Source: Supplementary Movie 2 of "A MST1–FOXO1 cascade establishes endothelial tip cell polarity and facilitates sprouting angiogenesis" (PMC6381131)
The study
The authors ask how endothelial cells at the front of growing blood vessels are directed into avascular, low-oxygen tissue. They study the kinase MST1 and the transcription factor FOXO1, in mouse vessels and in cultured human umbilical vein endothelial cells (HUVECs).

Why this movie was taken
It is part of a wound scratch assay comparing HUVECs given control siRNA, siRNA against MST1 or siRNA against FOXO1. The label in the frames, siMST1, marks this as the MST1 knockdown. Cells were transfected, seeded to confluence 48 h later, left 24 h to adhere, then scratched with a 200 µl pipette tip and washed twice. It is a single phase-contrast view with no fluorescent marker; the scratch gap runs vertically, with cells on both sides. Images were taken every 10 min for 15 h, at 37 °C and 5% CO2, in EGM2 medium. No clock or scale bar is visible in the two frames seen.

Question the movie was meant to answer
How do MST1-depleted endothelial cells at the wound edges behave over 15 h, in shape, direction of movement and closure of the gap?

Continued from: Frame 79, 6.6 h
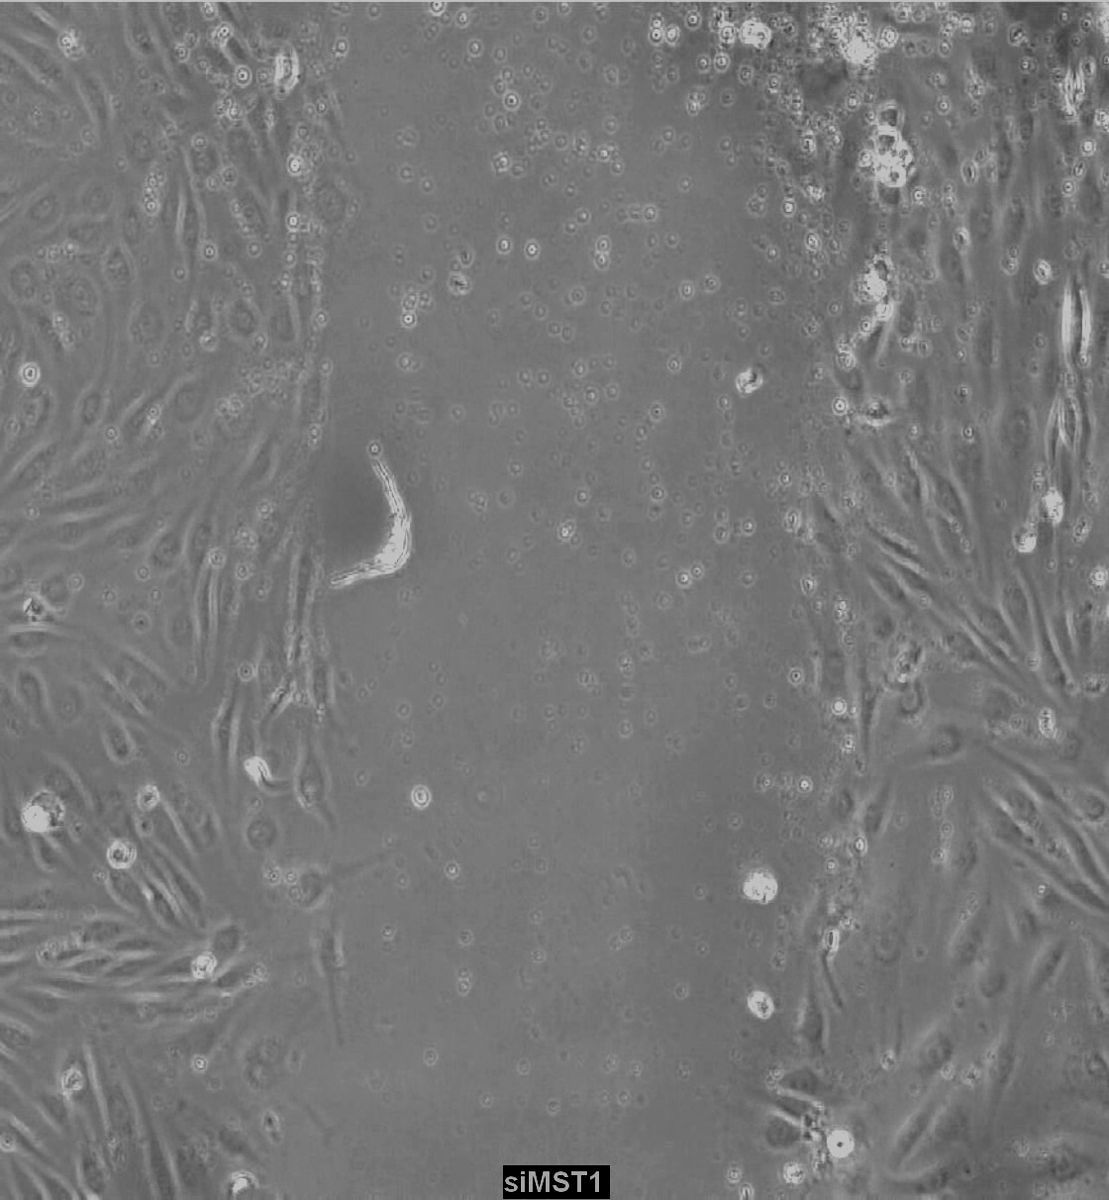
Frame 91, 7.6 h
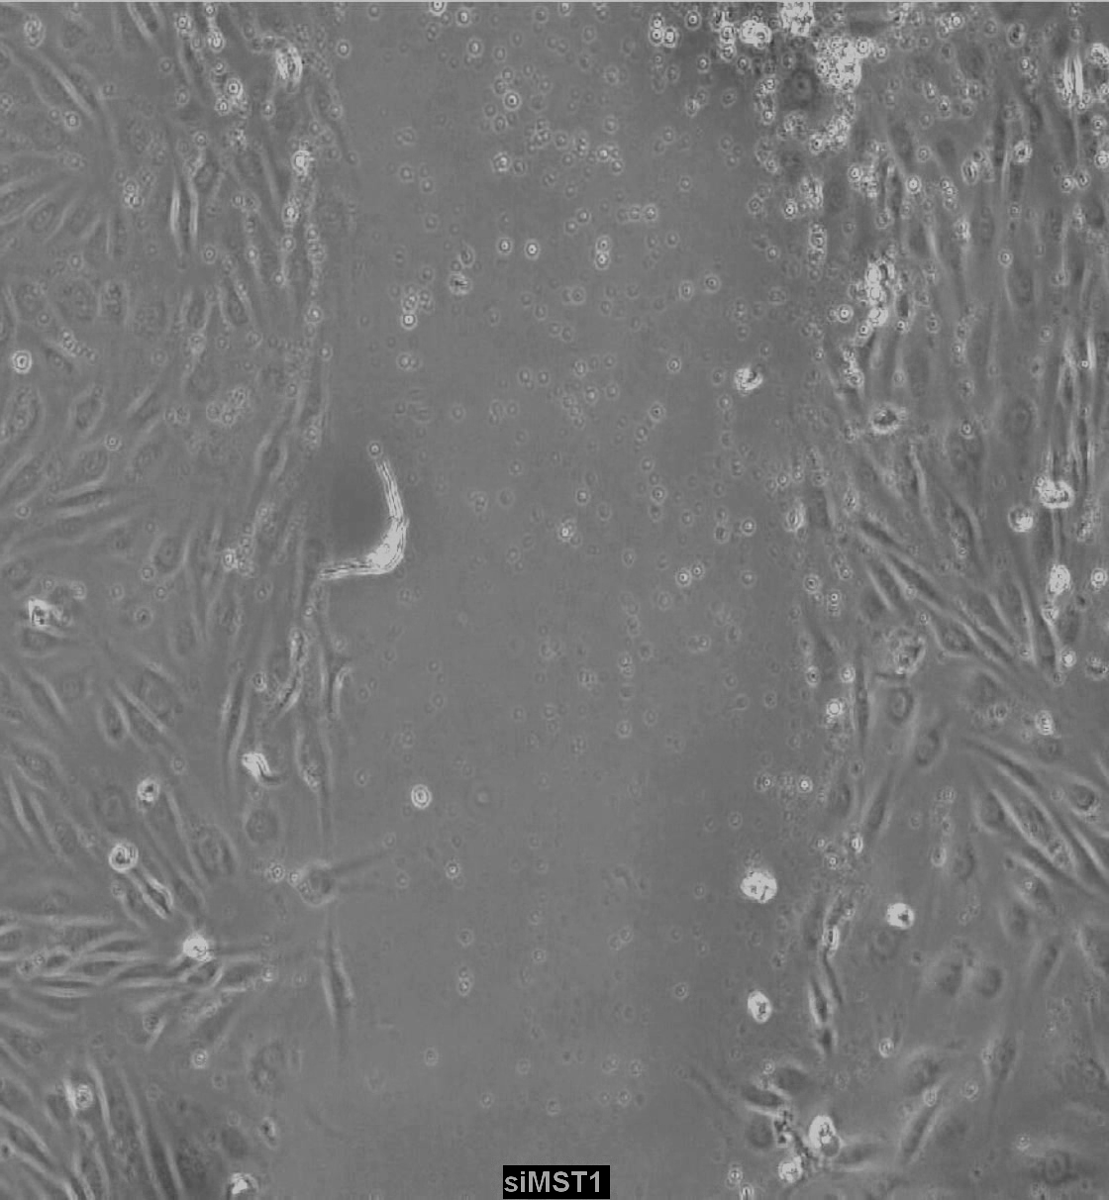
The MST1-depleted edge cells are still exploring the gap individually, and protrusions continue to outpace cell-body advance. On the strip side, the cell pointing into the space now has a broader, clearer tapered process, but its body has hardly followed. Actin-driven extension is probably continuing without enough traction or rear release to move the cell. Its lower neighbour stays a spindle along the wound. Above them, another edge cell shows a short curved tip at the gap.

Opposite, cells around the bottom clump spread further and one sends a thin process into the gap, supporting respreading there. Just above, an edge cell narrows into a refractile spindle, probably by partly retracting. The angled fan barely advances.

Deeper in that sheet, the two bright cells steadily lose refractility and become thin and elongated, so their thickening was reversible rather than lasting retraction. A clump near the upper margin leaves after about 6.9 h, exposing spindle cells, so it was probably loose debris. The gap remains wide.

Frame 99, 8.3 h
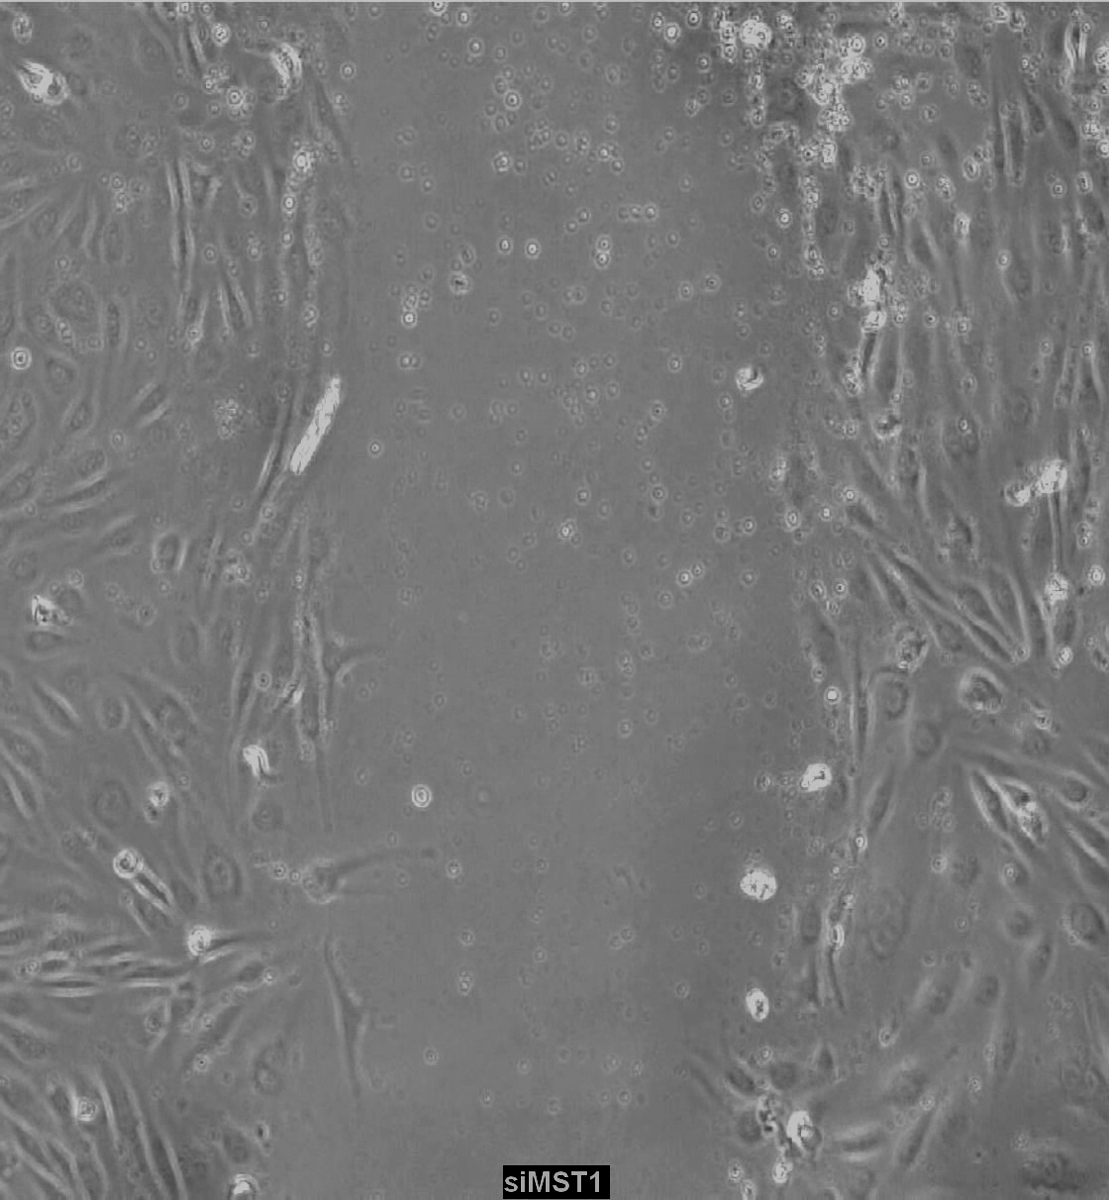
The MST1-depleted edge cells still enter the gap singly, with protrusion outrunning body movement. On the strip side, the lower cell's process lengthens markedly into the space and looks wider while its body stays almost in place. This probably reflects continued actin-driven extension without enough traction or rear release. Its lower neighbour develops a broader, angular body but remains mainly along the wound. Above, the short curved tip becomes a process pointing into the gap, so that cell has newly turned part of its front toward free space.

In the opposite sheet, just below the fan, a spindle cell thickens into a refractile oval by 7.9 h and is losing that shape by 8.3 h, so it has either contracted briefly or begun to divide. Nearby, a flat cell rounds up where it lay by 8.3 h, most likely entering mitosis, since a loose body would not need a flat cell to disappear beneath it.

The curled strip folds and shifts beside the margin between 8.2 and 8.3 h without dragging edge cells, fitting a loose fragment. The gap remains wide, narrowed by about a fifth, whereas the matched control has closed about half.

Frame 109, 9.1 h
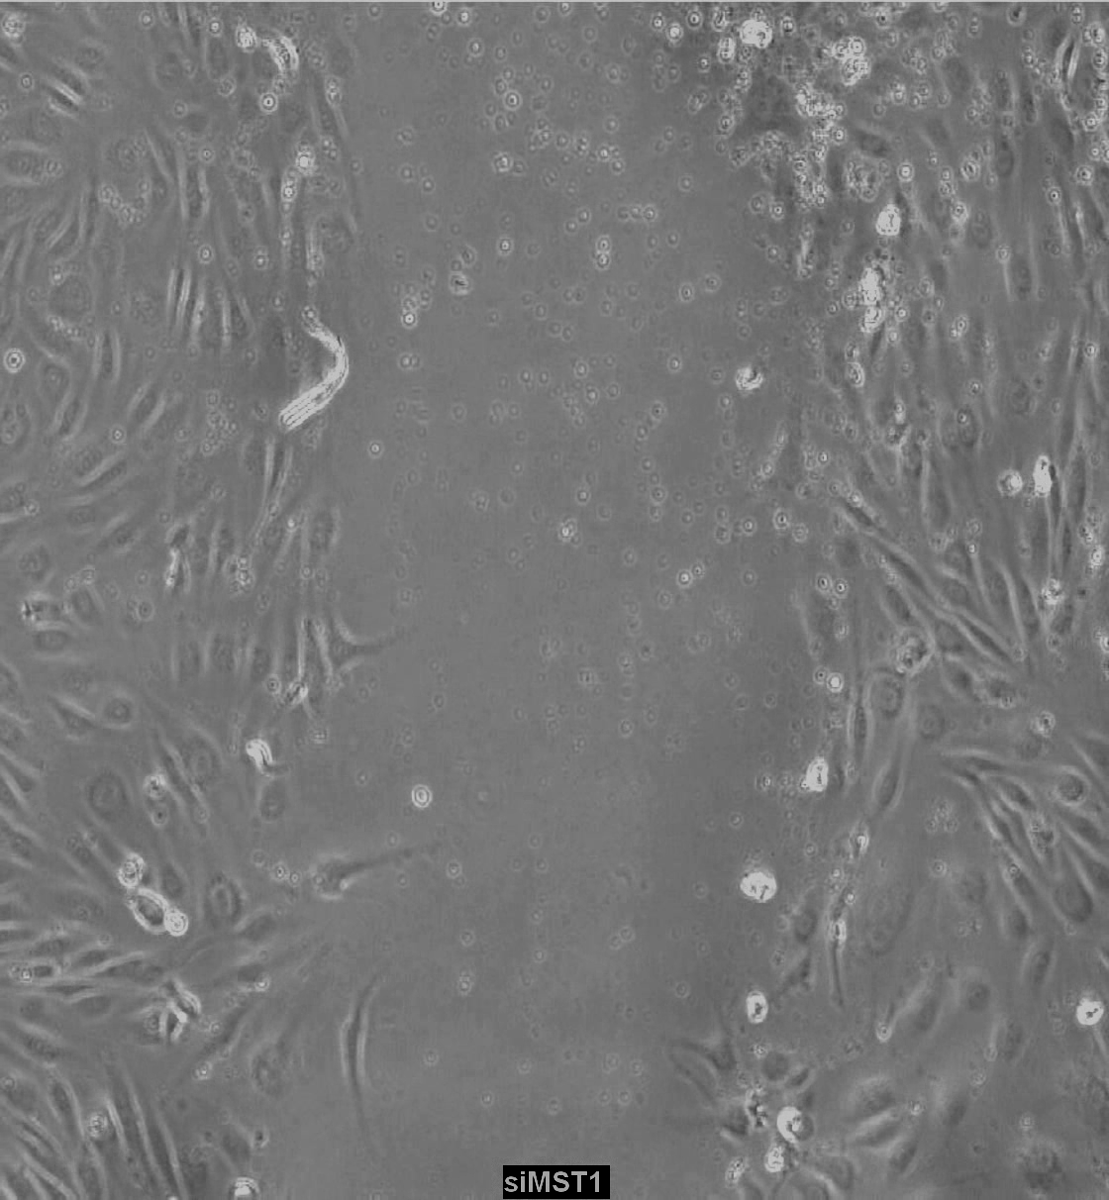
At least three MST1-depleted cells, probably four, divide behind the wound edges, showing that the sheets still proliferate. On the strip side, a rounded cell a few cells back sharpens by 8.4 h, pinches at its middle by 8.8 h, and its daughters begin to flatten by 9.1 h. This fits mitotic rounding, actomyosin-ring cytokinesis and re-adhesion. Farther down the same sheet, another cell rounds from about 8.6 h and lies as two refractile cells by 9.1 h. Opposite, the cell that rounded up at 8.3 h becomes a pair by 8.6 h and two flatter cells by 9.1 h, and an elongated cell below the fan probably pinches in two at about the same time. These divisions give no rate and do not close the gap.

At the strip-side edge, the newly turned cell lengthens and broadens its process into the gap. Lower down, the long process thickens at its base and the body edges forward behind it, while the spindle below shifts slightly toward the gap but stays along the wound. Opposite, a cell at the bottom cluster extends further, and near the upper end a debris-coated cell spreads into a broad, pointed shape facing the space. The gap stays wide, so protrusion still outruns collective advance.

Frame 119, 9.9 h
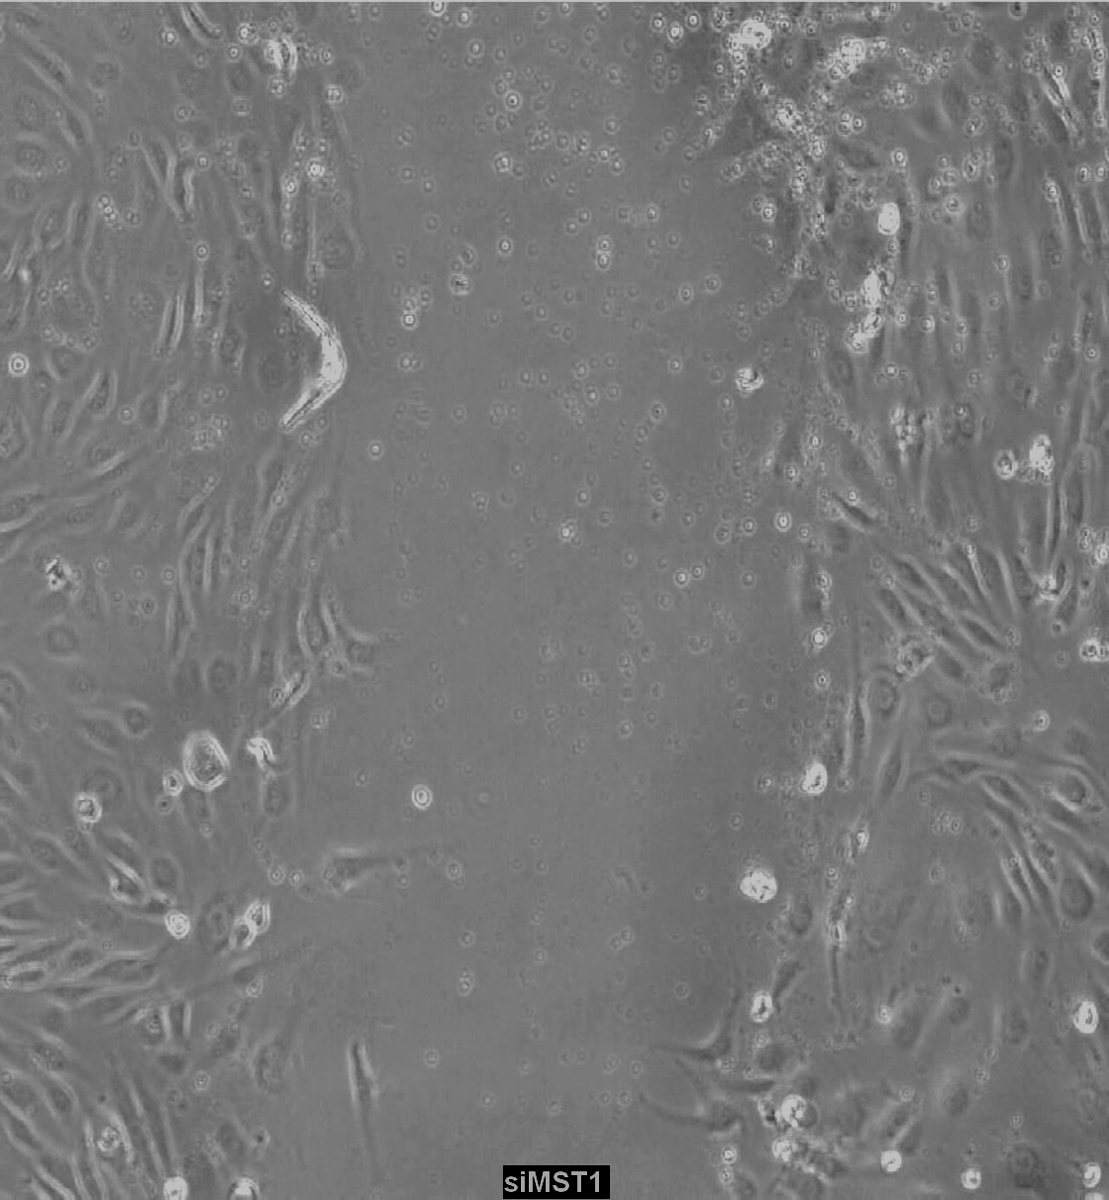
One MST1-depleted edge cell now carries its body into the gap behind its protrusion, while cells behind it keep dividing. On the strip side, the newly turned cell's process shortens as its body moves into it, and by 9.9 h the body lies beyond the old margin, still joined to the edge. The lower cell's body also edges forward behind its long process. Both fit front adhesions holding while actomyosin pulls the body up. The spindle below shortens and shifts along the wound, so not every response is gap-directed.

Next to the compact stub, a flat cell develops a refractile rim from 9.5 h and is a large, bright oval by 9.9 h, consistent with mitotic rounding of an attached cell. Nearer the gap, another flat cell rounds by 9.8 h and looks paired at 9.9 h, probably through cytokinesis, though respreading daughters would make that firmer. An already bright oval flattens into a spindle by 9.7 h, showing restored spreading.

Opposite, cells at the bottom cluster extend several tapered processes, some into the gap, and the debris-coated cell near the upper end pushes its pointed front farther out, dragging particles along. The gap still stays wide.

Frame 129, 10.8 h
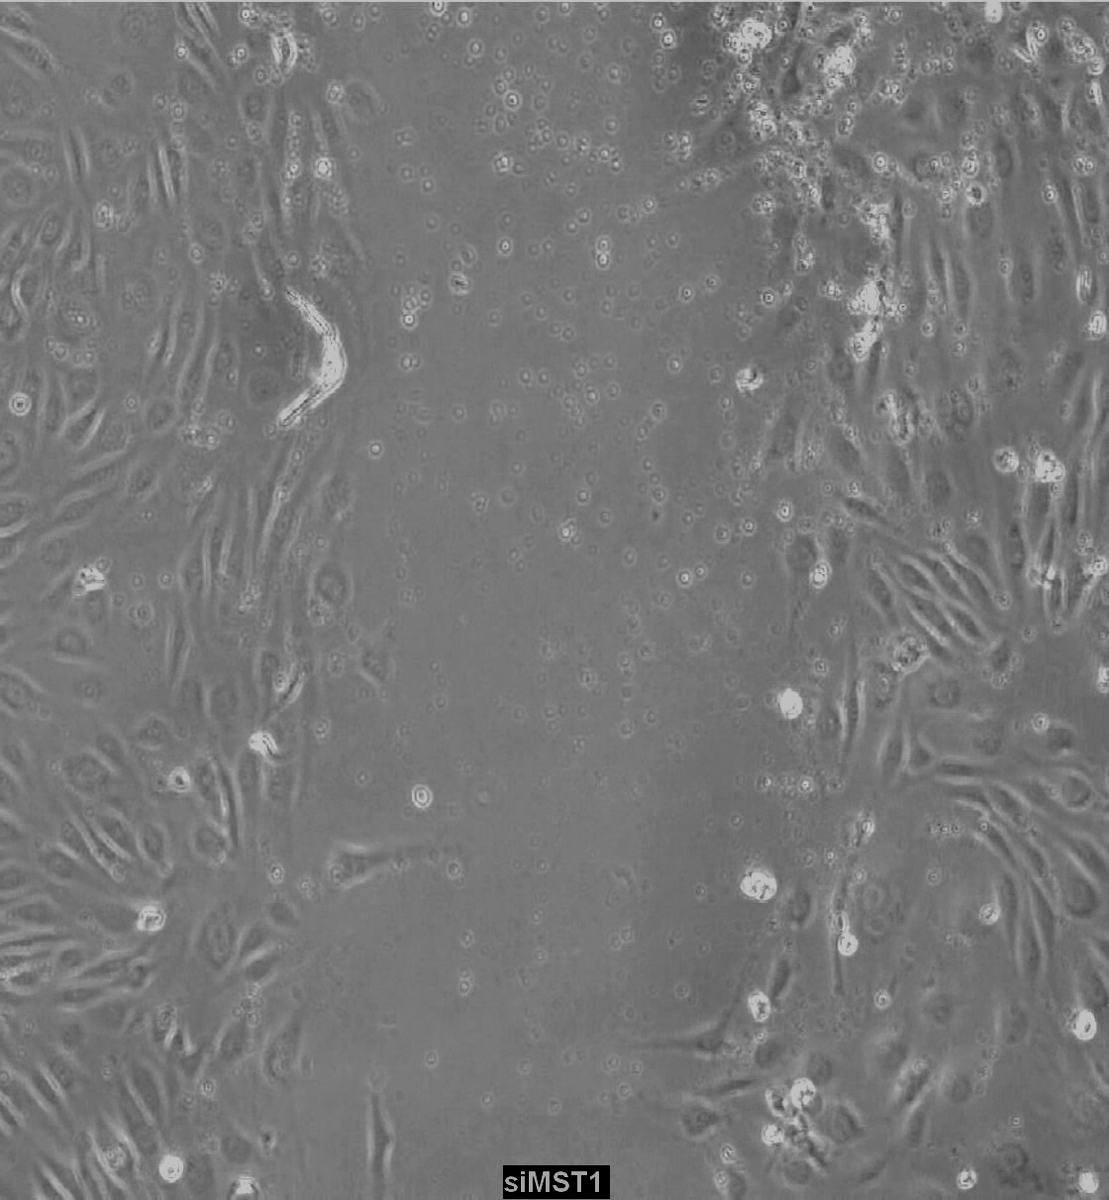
MST1-depleted edge cells are spreading into the gap at more sites on both margins, still individually. On the strip side, the newly turned cell moves farther in and by about 10.4 h appears separated from the edge, while a flat cell spreads behind it; its link to followers has evidently not held. The lower cell's process thickens while its body barely moves, so its forward shift has stalled for now. The spindle below travels mainly along the wound.

Opposite, beside the fan, a thin edge cell broadens around attached debris from 10.6 h, and its neighbour toward the upper margin becomes angular, probably through actin-driven spreading. Near the upper end, the debris-coated cell extends a long process into the space. At the bottom cluster, one gap-directed process lengthens slightly, but a neighbour loses its long process and becomes compact, so protrusions still turn over.

The large oval becomes irregular by 10.1 h and loses its brightness by 10.4 h, leaving flat, elongated cells side by side where it stood. This favours division with respreading, although brief blebbing and crowded neighbours leave the daughters uncertain. The paired cell nearer the gap flattened into spread cells, also favouring division. The gap remains wide.

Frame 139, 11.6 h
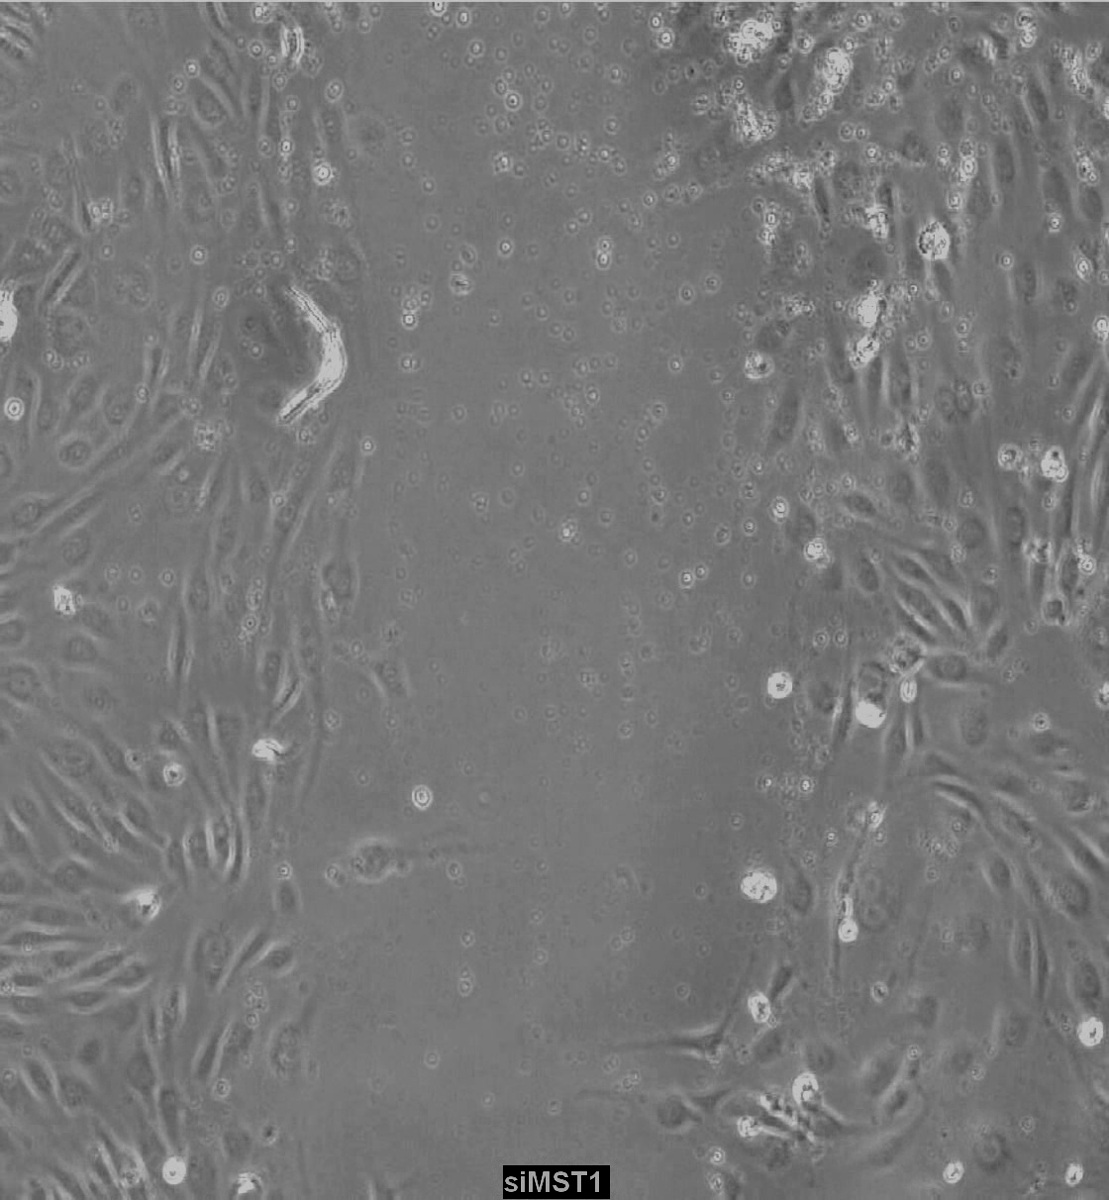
The MST1-depleted edge cells are now turning some long-lived protrusions into body movement, though still as individuals. On the strip side, the lower cell's body moves forward into the gap while its process reaches farther ahead, so the stall I noted at 10.8 h was temporary. New adhesions at the front probably now give actomyosin enough grip to draw the body forward as the rear releases. The newly turned cell above also moves slightly into the space, but the lone spindle slides along the wound and almost leaves view, so motility does not guarantee gap-directed polarity.

Opposite, the bottom cluster's leading cell lengthens its gap-directed process with little body advance. The cell below it shifts toward the gap and puts out a new thin process. The fan behind stays nearly in place, so followers are not yet being drawn in.

Behind the bottom cluster, a spindle cell thickens by 11.0 h, becomes two-lobed by 11.3 h and separates into two flatter cells by 11.6 h, fitting another division. Other rounded bodies crossing this sheet move too fast for crawling and are probably loose. The gap has lost only about a fifth of its area, whereas the matched control has lost about four-fifths, so cell supply alone does not explain the difference.

